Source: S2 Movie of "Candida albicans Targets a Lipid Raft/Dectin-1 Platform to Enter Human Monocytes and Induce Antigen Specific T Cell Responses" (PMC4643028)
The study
The authors take CD14+ monocytes from the blood of healthy human donors and test whether cholesterol-rich membrane microdomains (lipid rafts) and the β-glucan receptor Dectin-1 play a part in how these cells handle the fungus Candida albicans.

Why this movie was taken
It is the MBCD condition of a live-imaging set that also has cells without drug and cells given amphotericin B. MBCD (methyl-β-cyclodextrin, 5 mM) extracts cholesterol from the plasma membrane. Live monocytes were stained, treated with MBCD, held 30 min on ice with heat-killed C. albicans (3 fungal cells per monocyte), then warmed and plated; recording began 10-20 min after plating. Green: FITC on C. albicans. Red: antibody-labelled Dectin-1. Magenta: cholera toxin B subunit, which binds the raft marker GM-1. Grey: DIC, showing cell shape. One merged panel, a single confocal slice, 1 frame per min for about 2 h. No clock is printed; the scale bar is probably 5 µm, as in the matching figure.

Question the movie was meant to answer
In MBCD-treated monocytes, how are the raft marker and Dectin-1 distributed over time, and what happens between the monocytes and the fungal cells?

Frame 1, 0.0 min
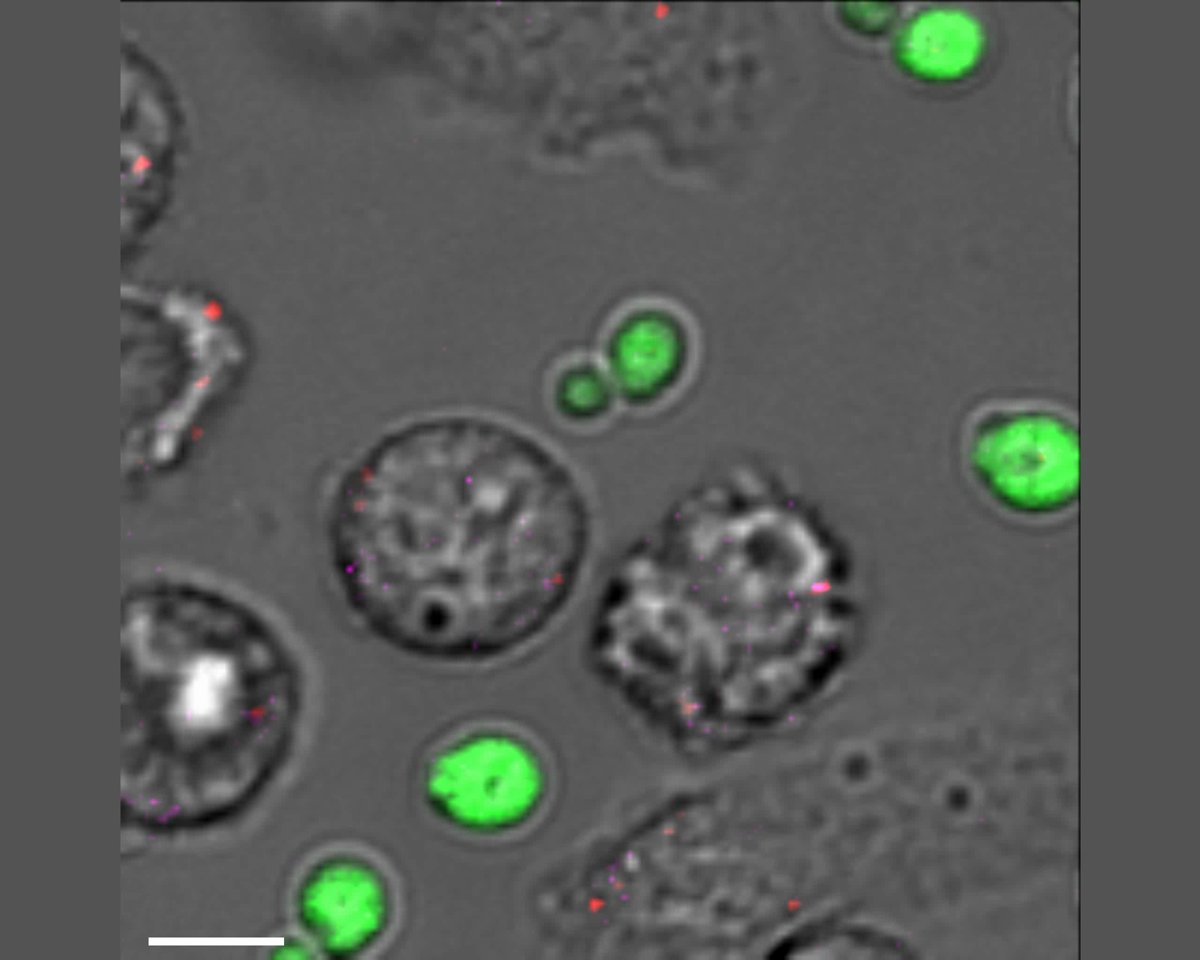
Human monocytes here share a dish with heat-killed *Candida albicans* after MBCD has drawn cholesterol from their plasma membranes. In other work, Dectin-1 on the monocyte binds β-glucan, which heat killing exposes in the yeast wall. Clustered receptors then signal through Syk, and actin pushes membrane around the particle to form a phagocytic cup. Cholesterol and GM-1-rich rafts are thought to help gather the receptor at that contact, and this experiment tests that idea by removing the cholesterol. Because the fungi are dead, their attached buds are arrested divisions, and any capture must come from the monocytes.

At this moment the monocytes are mixed in state: one is round and smooth, its neighbour is lumpy with ring-like, probably vacuolar structures, and others have flattened onto the substrate, so adhesion and spreading still occur in some. Dectin-1 and GM-1 appear only as sparse, separate puncta, with a possible overlap at the lumpy cell's edge and no continuous rim. That fits disrupted rafts, but weak labelling or a single thin slice could look similar. The FITC-bright yeasts lie free between cells; none is clearly held in a cup or internalised in this plane, despite the preincubation together on ice.

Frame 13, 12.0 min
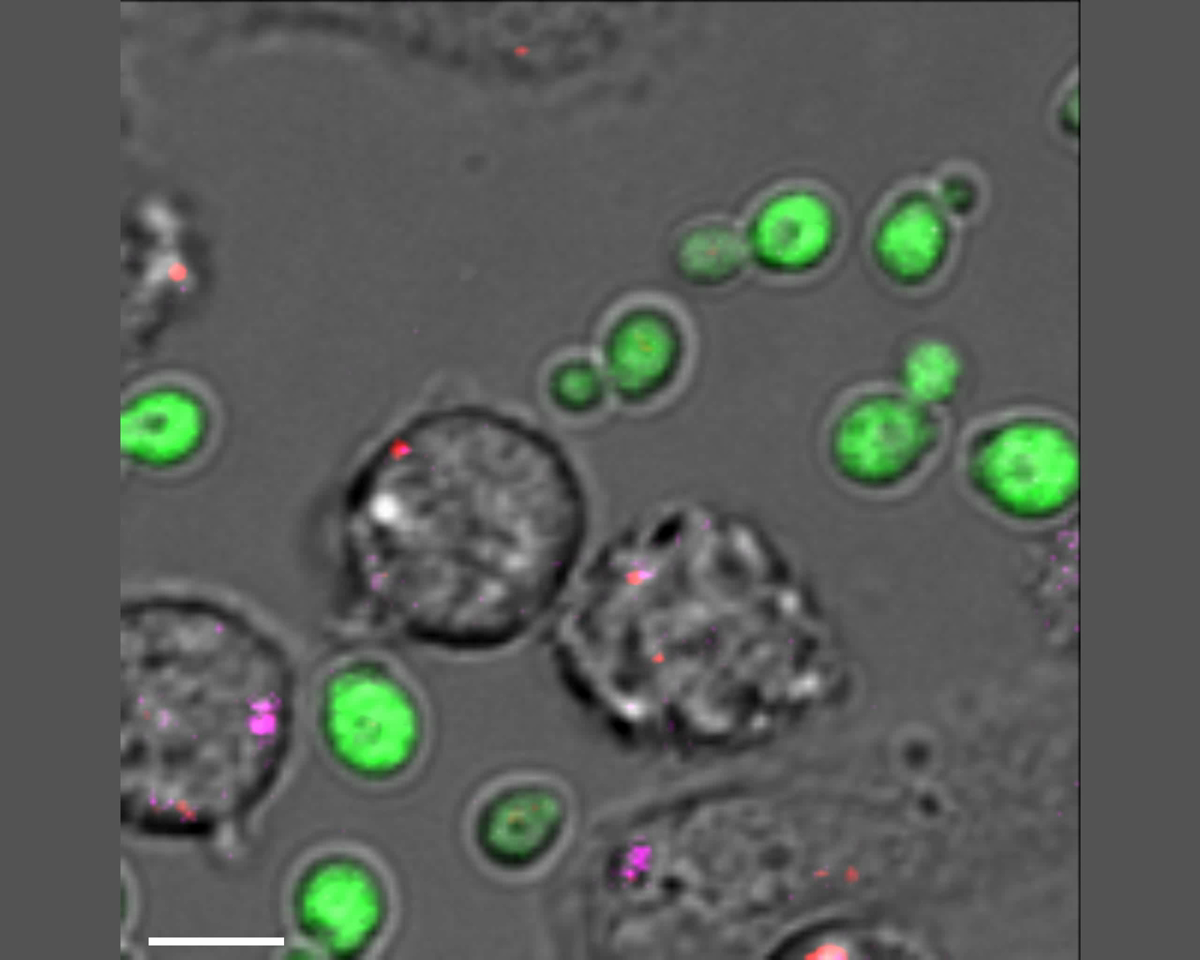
The monocytes are actively probing, but they do not capture yeast in this slice. The round monocyte repeatedly pushes out and withdraws short protrusions: one meets a neighbouring yeast at 6 min, with a small Dectin-1 focus at its base for that minute only and no clear GM-1; the cell is smooth again by 10 min, and new projections appear by 12 min. Actin is probably still driving its membrane, though weak cortical attachment and blebbing could contribute. That brief contact never becomes a cup, and the yeast ends up between two monocytes. The dead yeasts otherwise arrive and shift by drift.

In the left-hand monocyte, GM-1 gathers at 5 min into a patch of about 1 µm² just inside the margin, several micrometres from any yeast. It nearly vanishes at 7-8 min and by 9-12 min faces the yeast, which has now come close; Dectin-1, elsewhere at first, lies beside or within it at 10-11 min. The lumpy cell also shows the two markers overlapping at 6 min, with no yeast there. Some raft lipid can therefore still cluster after MBCD without a yeast, perhaps through endocytosis or toxin crosslinking, which enlarges GM1 domains in other cells (PMC8209009).

The lumpy cell's outline and rings change within minutes, so those rings were probably surface folds rather than vacuoles.

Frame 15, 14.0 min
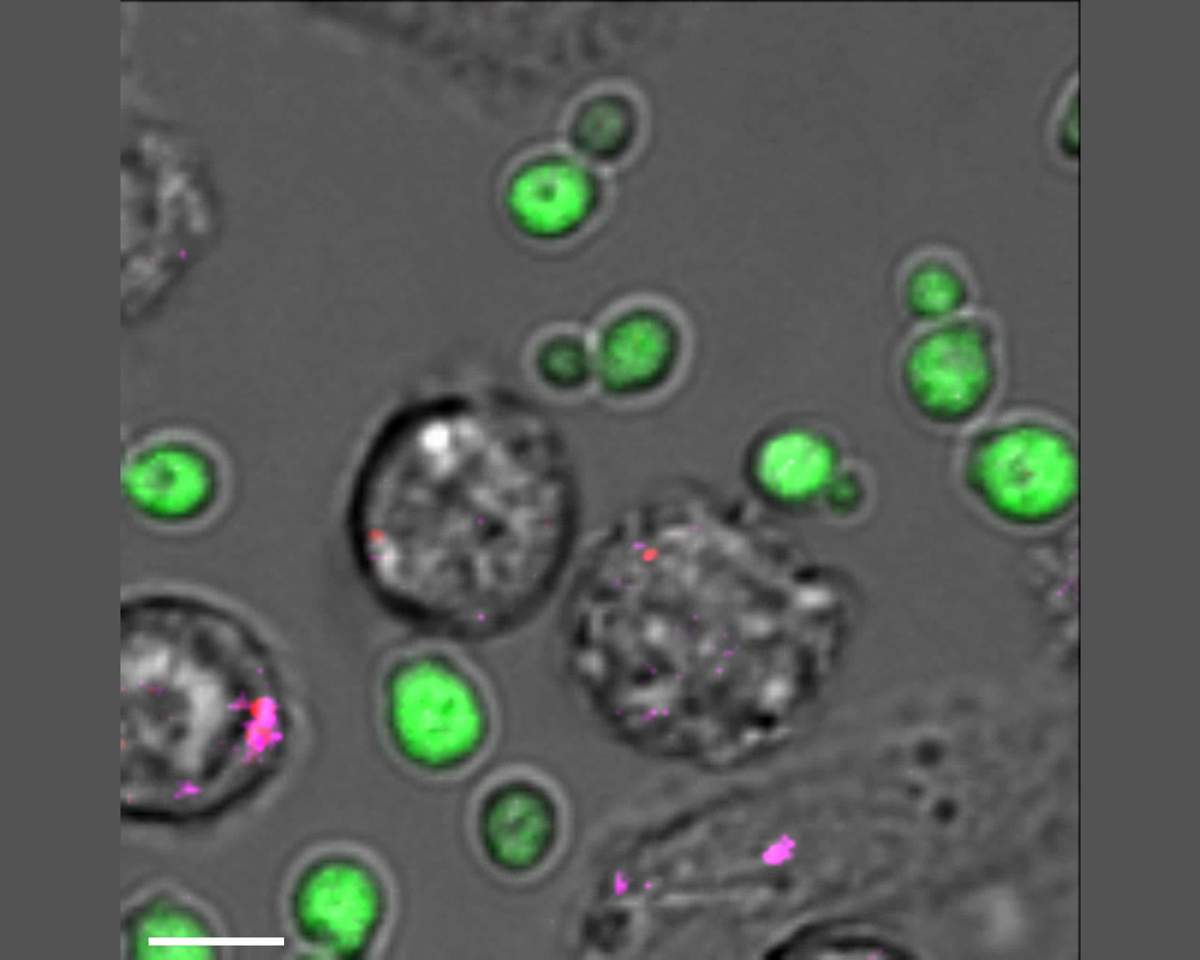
Dectin-1 and GM-1 lie together again in the left-hand monocyte, yet the cell still does not capture the yeast beside it. The yeast comes very close at 13 min, with a faint projection at the cell margin between them. At that contact the patch is at its smallest, a trace of GM-1 with one small Dectin-1 focus, so neither marker builds up against the yeast. By 14 min the yeast has moved off beneath the round monocyte, and only then is the patch large, with about 1.4 µm² of GM-1 and Dectin-1 overlapping it. Receptor and raft lipid can therefore still cluster together after MBCD, probably in residual rafts or shared endosomes. Because GM-1 gathered there before this approach, the yeast need not have triggered it. The cell's interior also changes appearance, so a shift in focus or cell rotation may exaggerate both the loss and the return.

In the flattened monocyte, a GM-1 cluster appears about 5 µm further inward within a minute, fast enough to suggest vesicle transport, though it could be a different cluster. The round monocyte reshapes its margin without forming a cup.

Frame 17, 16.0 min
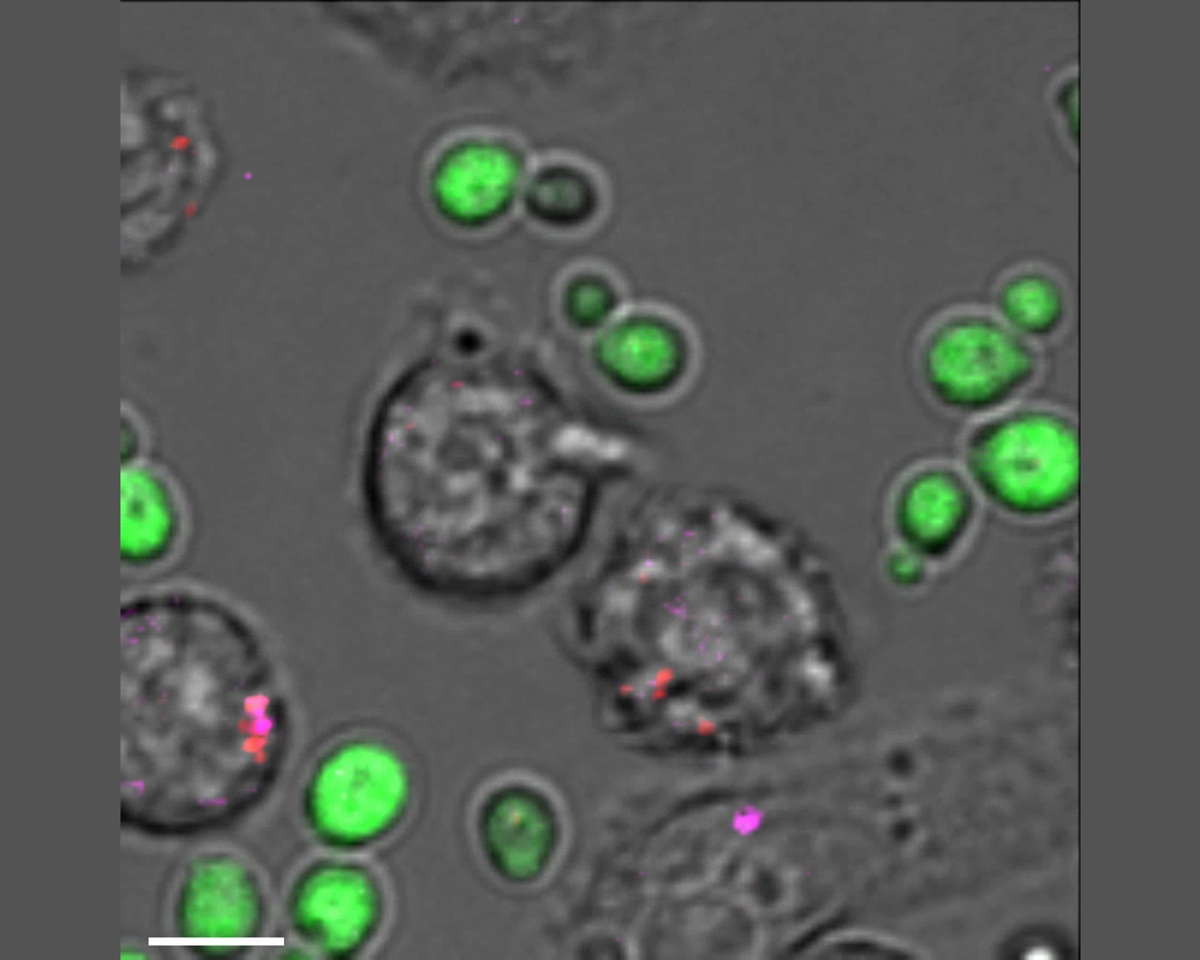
The left-hand monocyte keeps Dectin-1 and GM-1 together at the same margin, and the yeast that had moved off drifts back to within about 1 µm of it by 16 min, still unattached. The patch shrinks into two mixed foci at 15 min, then becomes a short row at 16 min, with Dectin-1 beside as well as overlapping GM-1, just above the side nearest the yeast. The enlargement noted at 14 min was therefore not sustained growth. A patch that was present before the yeast came and while it was away, with no membrane rising around the particle, fits residual rafts or a shared endosome better than a forming phagocytic cup.

Dectin-1 foci also appear near the lower edge of the lumpy monocyte at 16 min, mostly without GM-1 and with no yeast touching there. They may be receptor clusters moving into the slice; the flattened cell's GM-1 cluster likewise dims and returns, so single-frame changes are weak evidence of transport.

The round monocyte extends a blunt process of about 3 µm within a minute, probably actin-driven or a bleb. It carries no obvious Dectin-1 or GM-1 and passes below the budded yeast without engulfing it, so motility persists without capture.

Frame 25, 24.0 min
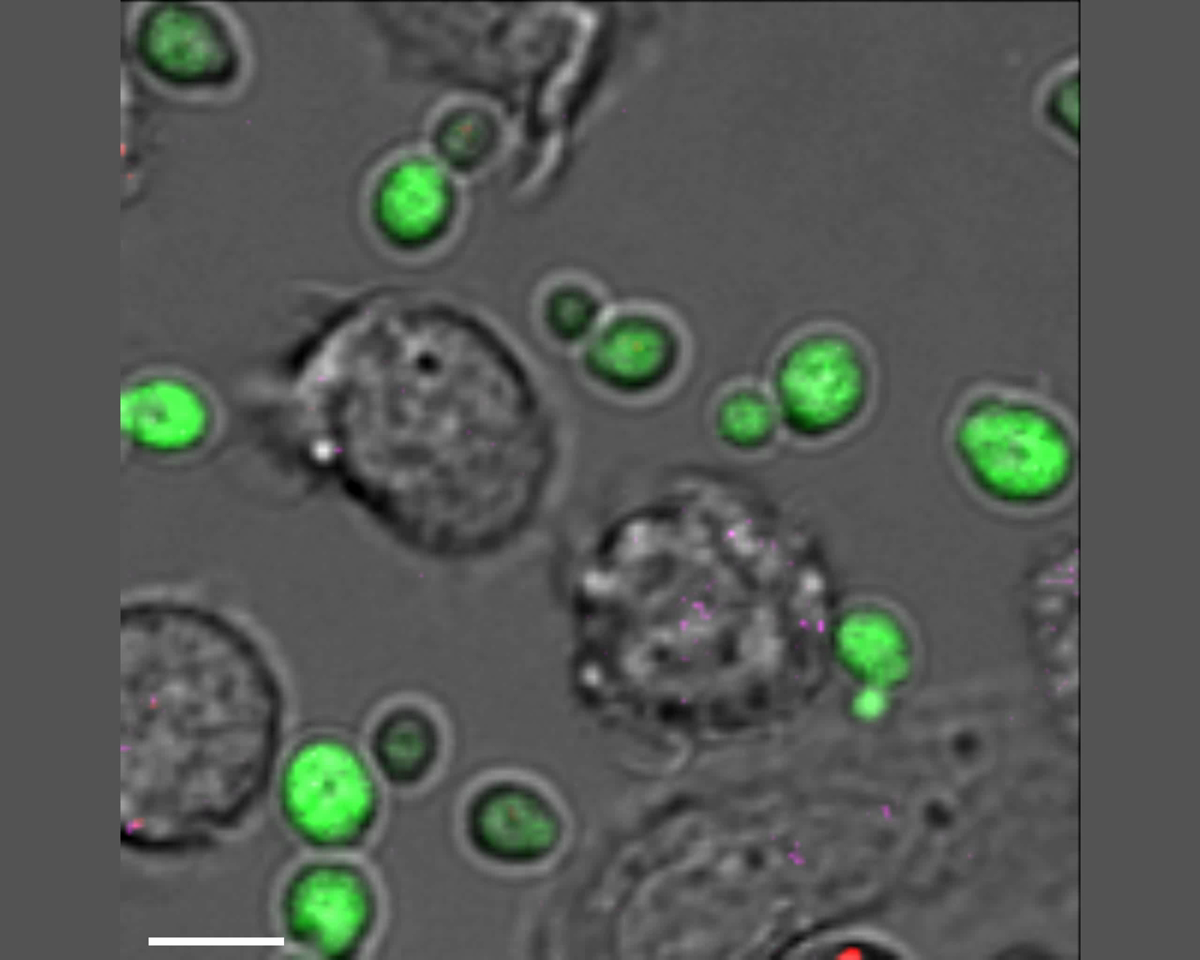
The left-hand monocyte makes the closest attempt at capture so far, but it does not hold the yeast. At 18 min it slides a thin process beneath the yeast lying about 1 µm from its margin, with two Dectin-1 foci at the base and almost no GM-1. By 19 min the process is gone. The mixed patch has by then lost most of its GM-1, and the Dectin-1 foci flicker and fade by 23-24 min, through dispersal or movement out of the slice, although the yeast stays close and almost touches the cell at 24 min. Receptor alone near a particle is thus not followed by a cup.

The round monocyte has polarised and shifted about 2-3 µm away from the lumpy cell, so MBCD has not abolished its motility. It withdraws its blunt process by 17 min, becomes oval, and from 19 min concentrates thin projections and ruffles on the opposite side, probably through local actin assembly. Dectin-1 and GM-1 cluster together at the base of that front at 21 min, with no yeast touching, and are gone a minute later.

The lumpy monocyte fails to hold a small yeast that meets its lower margin at 21 and 23 min. At 24 min a budded yeast touches its opposite side, where GM-1 puncta face it without evident Dectin-1; some were near that margin before contact, so recruitment is unproven.

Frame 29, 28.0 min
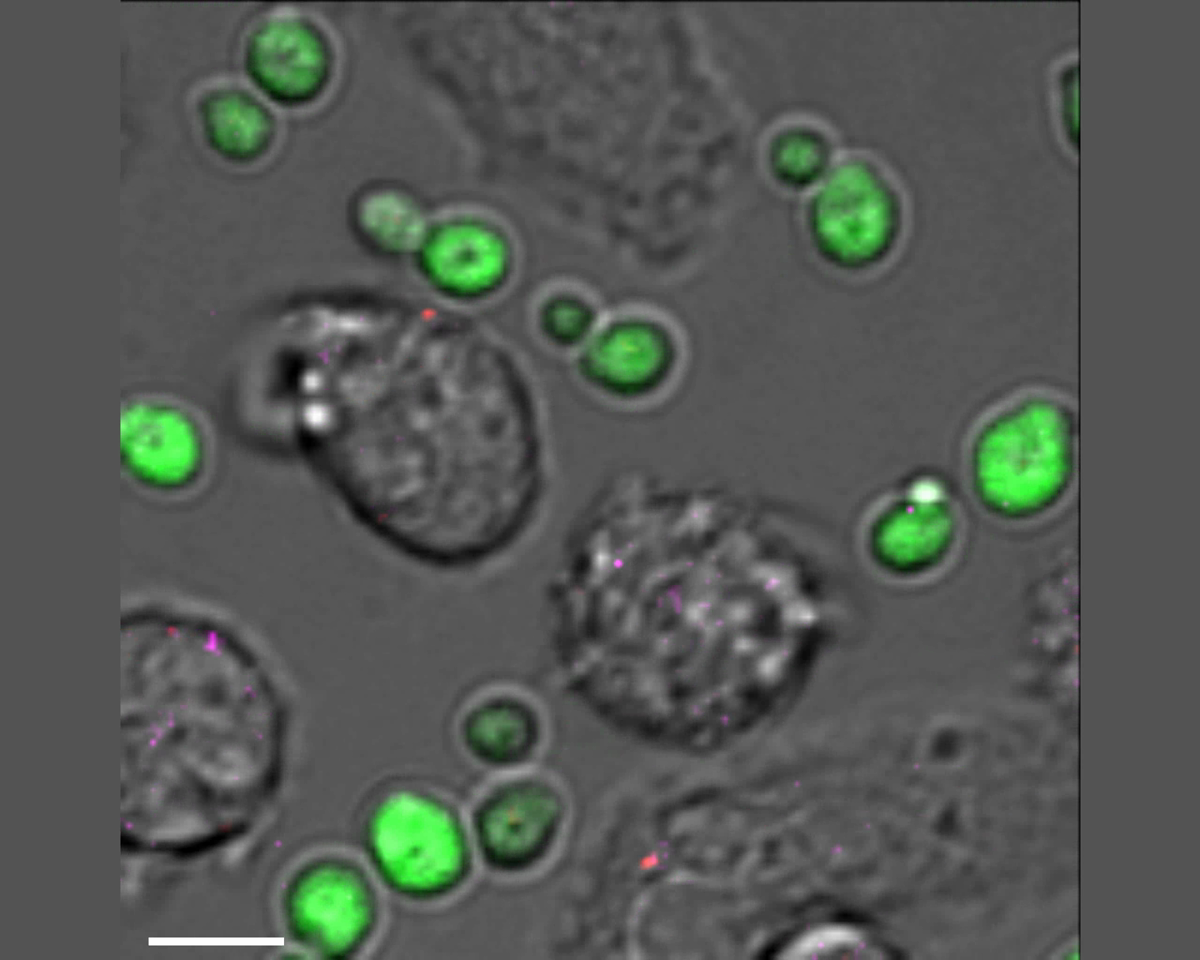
The monocytes keep remodelling their membranes without turning yeast contact into capture. The lumpy monocyte loses the budded yeast that touched it: by 25 min the pair is several micrometres away, then turns freely, so no stable tether had formed. Dectin-1 and GM-1 overlap briefly at this cell's opposite margin at 25 min, with no yeast there.

The round monocyte swings its ruffled front toward a drifting budded yeast at 25-26 min, then back by 28 min, leaving a rounded lobe. Actin is probably driving this, but the yeast may simply have drifted into its path. At 28 min a small Dectin-1 focus lies at the margin facing that yeast, without clear GM-1 or a cup; one frame cannot establish recruitment.

The left-hand monocyte puts out a thin tail at 25 min, away from the nearby yeast, with a small Dectin-1 focus at its base; at 26 min only a small, mainly GM-1 spot remains at the lower margin. These are too small to say whether they come from the earlier mixed patch. The neighbouring yeast leaves at 26 min, so ten minutes of lying within about 1 µm had not tethered it. By 28 min GM-1 appears at this cell's upper margin, apart from Dectin-1. The upper monocyte loses its raised edge and appears flatter, consistent with continued spreading.

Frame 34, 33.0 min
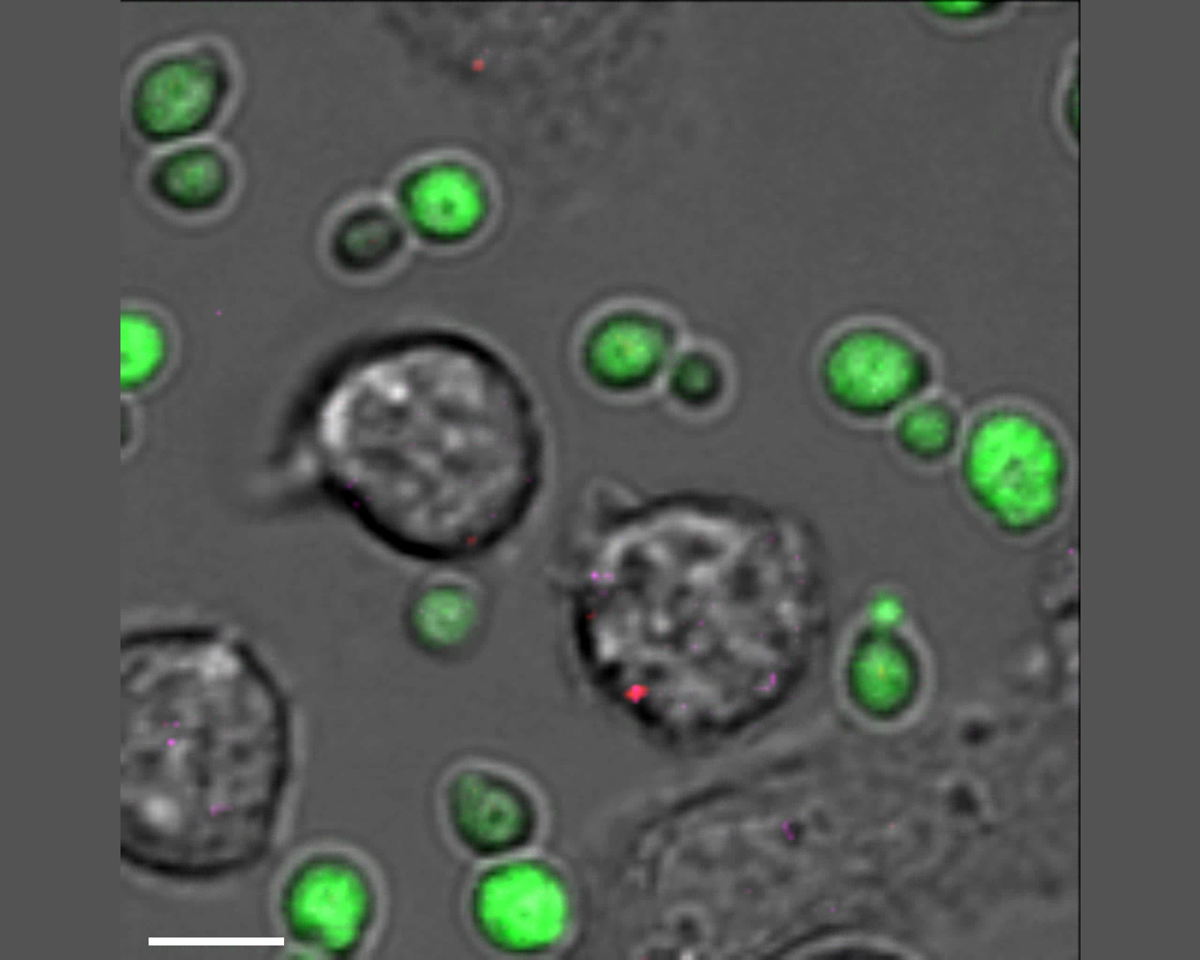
The round monocyte meets the budded yeast more closely than before but still does not capture it. It reshapes from an oval to a lemon form at 29 min, with a faint tip pointing toward the pair, then to a teardrop, and is nearly round by 33 min with one thin process on its side. The mother yeast lies against its upper margin at about 30-32 min. GM-1 appears beside that contact at 30 min and Dectin-1 at 31 min, but neither builds up there and no cup forms. By 33 min the pair has drifted about 3 µm away. The Dectin-1 focus seen there at 28 min had already gone at 29 min, so stable recruitment now looks less likely.

The lumpy monocyte extends a point toward a small yeast at 31 min, which then moves away, probably to just below the round monocyte. Its bright Dectin-1 focus at 33 min has no yeast touching it and no clear GM-1. Motility and receptor clustering therefore persist, while firm adhesion seems to be the missing step, perhaps because of the cholesterol loss.

